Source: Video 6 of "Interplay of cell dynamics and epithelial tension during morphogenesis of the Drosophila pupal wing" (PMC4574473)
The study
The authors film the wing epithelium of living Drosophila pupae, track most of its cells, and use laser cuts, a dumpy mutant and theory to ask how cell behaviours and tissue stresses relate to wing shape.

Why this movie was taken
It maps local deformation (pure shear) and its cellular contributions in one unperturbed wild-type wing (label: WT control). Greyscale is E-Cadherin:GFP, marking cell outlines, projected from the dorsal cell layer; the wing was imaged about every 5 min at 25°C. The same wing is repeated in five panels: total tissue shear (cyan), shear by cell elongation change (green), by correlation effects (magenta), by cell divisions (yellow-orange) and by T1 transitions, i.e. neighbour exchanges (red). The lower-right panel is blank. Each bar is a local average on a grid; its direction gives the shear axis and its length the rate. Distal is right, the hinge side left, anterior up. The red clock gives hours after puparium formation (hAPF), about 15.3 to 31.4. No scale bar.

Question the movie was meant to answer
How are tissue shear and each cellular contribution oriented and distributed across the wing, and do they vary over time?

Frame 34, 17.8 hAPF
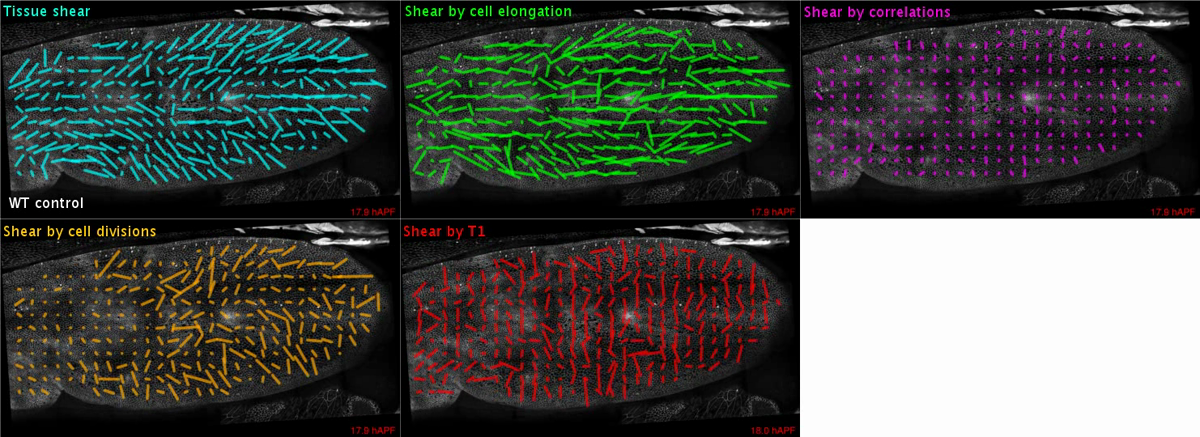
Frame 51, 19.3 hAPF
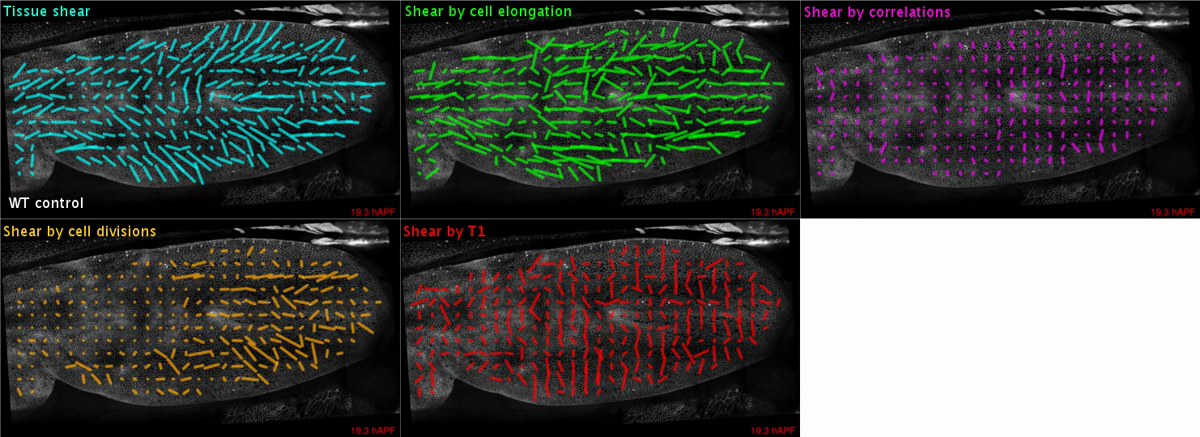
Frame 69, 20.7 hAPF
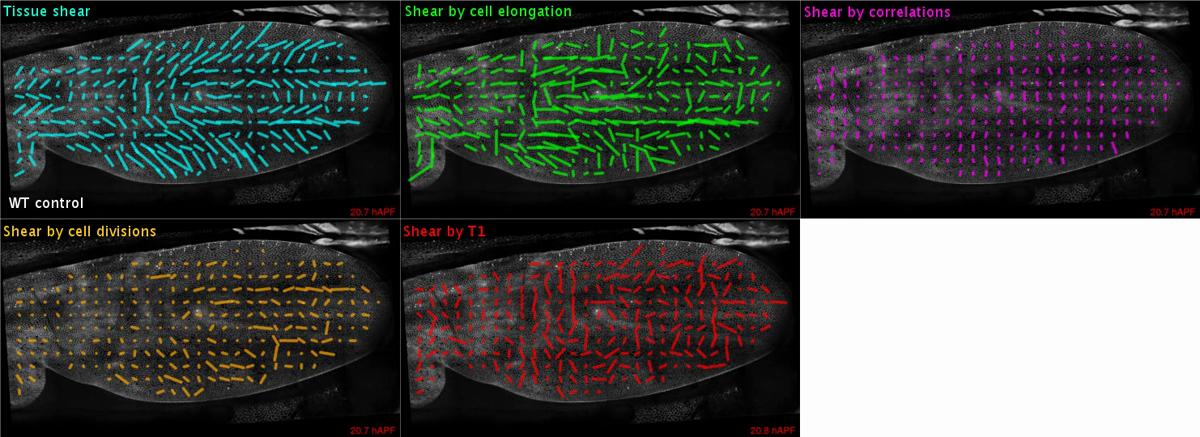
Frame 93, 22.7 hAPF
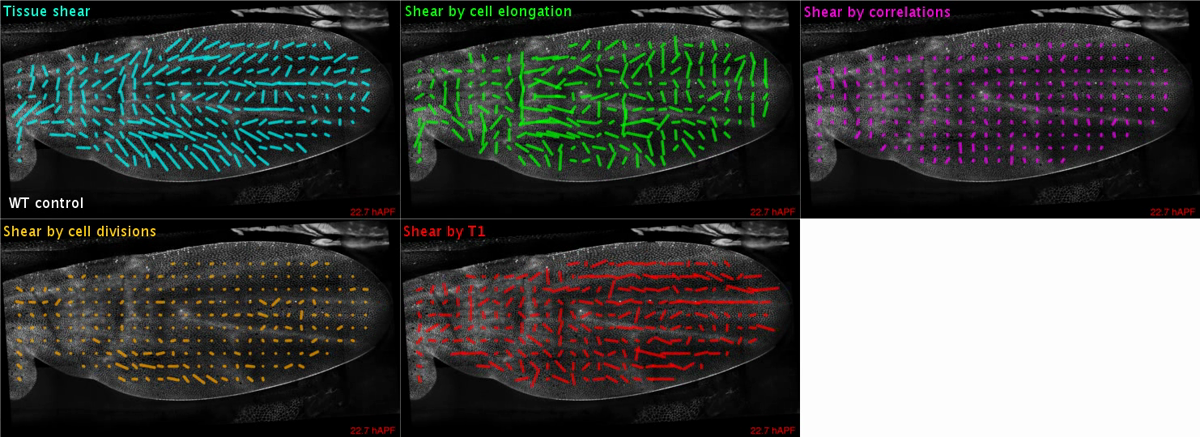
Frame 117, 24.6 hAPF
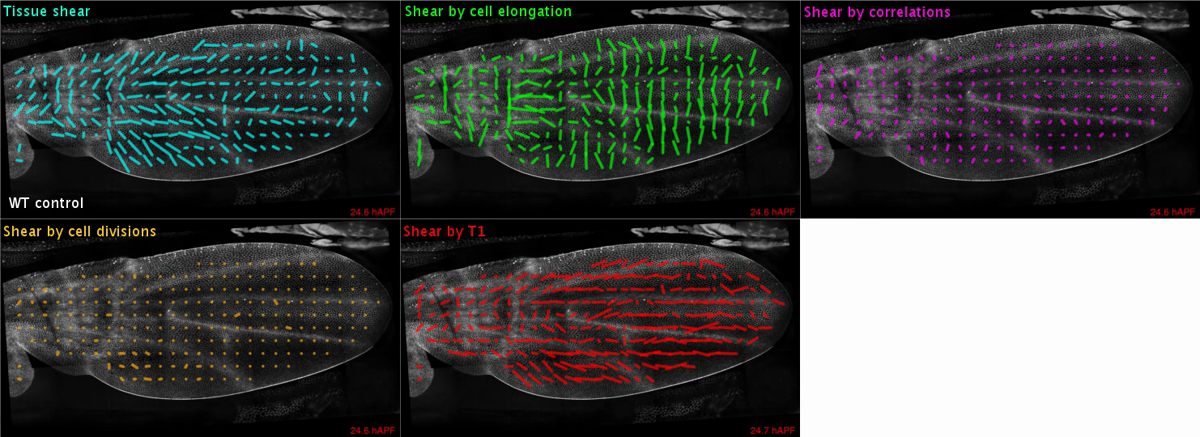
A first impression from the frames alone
Division shear turns lengthwise well before neighbour exchanges do. Seen: remaining division bars in the distal blade are already biased lengthwise around frame 51, while T1 bars in the same tissue remain transverse and reverse between about frames 69 and 82. Established: in many epithelia spindles follow cell shape or tension. Inference: divisions may read the mechanical axis early, while T1s obey a different, perhaps planar-polarised, cue until that cue weakens or stress exceeds a threshold.

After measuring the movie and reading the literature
Wing cell divisions turn lengthwise before neighbour swaps
In the developing fly wing, the stretching caused by cell divisions becomes lengthwise about two to four hours before the stretching caused by cells swapping neighbours does, a sequence the source paper already plots for three wild-type wings.

In a pupal wing, divisions and neighbour swaps (T1s) reshape the tissue alongside changes in cell shape. The first reader noticed that beyond the anterior crossvein division bars already point along the wing while T1 bars still point across it. What cannot be tested from this display movie is the cause: it holds no single-event axes, forces or dachs wings.

The order itself is real. At 19.3-20.1 h, 15 of 16 distal patches have lengthwise division shear and crosswise T1 shear; at frame 50, 66 of 88 division bars but only 24 of 105 T1 bars lie within 45 degrees of the long axis. Divisions cross zero at 17.75 h (16.2-18.8) and T1s at 20.68 h (20.5-20.9), a lag of 2.9 h (1.8-4.5). The division crossing is loose because division order hovers near zero from 16.3 to 18.2 h. The proximal blade shows the same order, so it is not a distal speciality. One correction: posterior-distal division shear is still oblique on average at 18.0-19.4 h.

The one other shear-map movie, dumpy, repeats the order in 15 of 15 patches, with a lag of 5.2 h (4.3-7.0). Its T1s turn 2.7 h (2.0-3.9) later than in wild type. The change in division timing, 0.4 h (-1.0 to 2.0), is unresolved. This is one wing of each kind.

The source paper already has the result. Figure 6A averages three wild-type wings: division shear turns lengthwise near 18.5 h, T1 shear near 21.5-22 h; the text places the former in phase I and the latter in phase II. Figure 8 and its first supplement show the order in dumpy and severed wings. Autonomous crosswise T1s, stress-dependent reversal and a delay are the authors' own account.

Whether divisions read the mechanical axis is contested. The authors argue they are autonomous, though residual elongation might orient them. My local test found no alignment with elongation change beyond shuffled, which does not help the mechanical reading. The nearest other paper, PMC7617321, finds that Dachs drives crosswise divisions and T1s at 16-18 h, and that dpy-RNAi makes divisions more crosswise. That is hard to square with the source paper's dumpy wing. A tug-of-war fits best, but is inferred here.

What is left is small: before 18.6 h anterior distal divisions are more lengthwise than posterior ones in both wings, while T1s turn together. Fan-shaped shear may explain it. The finding is real, already plotted and largely explained.

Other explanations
1. Divisions follow an autonomous planar cue, independent of tension (source paper's first option). For: PD division shear in dumpy and severed wings; no detectable shift of division crossing in dumpy. Against: dpy-RNAi makes divisions more AP; dachs plus dpy-RNAi leaves them unpolarised. About 25%.
2. Divisions read instantaneous tissue shear. For: local alignment 0.30-0.40 against shuffled -0.05 to 0.22. Against: division shear is a term of tissue shear, so part is built in; in dumpy, blade shear is AP while division shear is PD. About 5%.
3. Decomposition bookkeeping: T1 shear mirrors elongation change because terms sum to the total. For: striking reciprocity. Against: gained-junction angles, counted separately, are AP at 18.9 h, mixed at 21.0-21.5 h and PD at 24.5 h. Under 5% as a full account.
4. A few mitoses or a display artefact. Against: 77-95 distal division bars per frame at frames 44-62, 15/16 patches, lag <=0 in 0 of about 2,000 WT and 0.15% of dumpy resamples; direction-only S agrees with length-weighted Q. Under 2%.

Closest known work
PMC4574473 (source, opened): the same sequence, blade-averaged in three WT wings; same idea for T1s, a different one for divisions.
PMC7617321 (opened): nearest other paper. Same region (distal to the anterior crossvein) and stage; AP divisions and T1s at 16-18 h through Dachs, more PD divisions at 20 h as tension rises, with dachs and dpy-RNAi tests like those the first reader proposed. Differs: fixed time windows of single-event angles, no continuous lag.
PMC10843330 (opened in part): core PCP mutants leave these behaviours largely unchanged.
PMC4811803 (opened in part): division and rearrangement maps in notum and wing; this sequence was not in the passages returned.
PMC11806038 (search result only): stress promotes PD core polarity.
Left as new: only a numerical lag per region and the anterior-posterior difference in division axis.

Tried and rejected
Alignment of division bars with elongation-change bars: no better than shuffled in any window, and with T1 bars near zero to weakly negative; the former tests rate of change, not the long-axis rule. The claim that dumpy leaves division timing unchanged was dropped to 'not resolved' once its interval was computed (-1.0 to 2.0 h). The first bar fitter exceeded the time limit and was rewritten. Needed but not run: single-event axes against local cell shape (Videos 4-5 would need new segmentation and tracking), dachs wings (not filmed here), severed-wing maps (only curves published). Videos 8-9 were not opened because they are not shear maps.

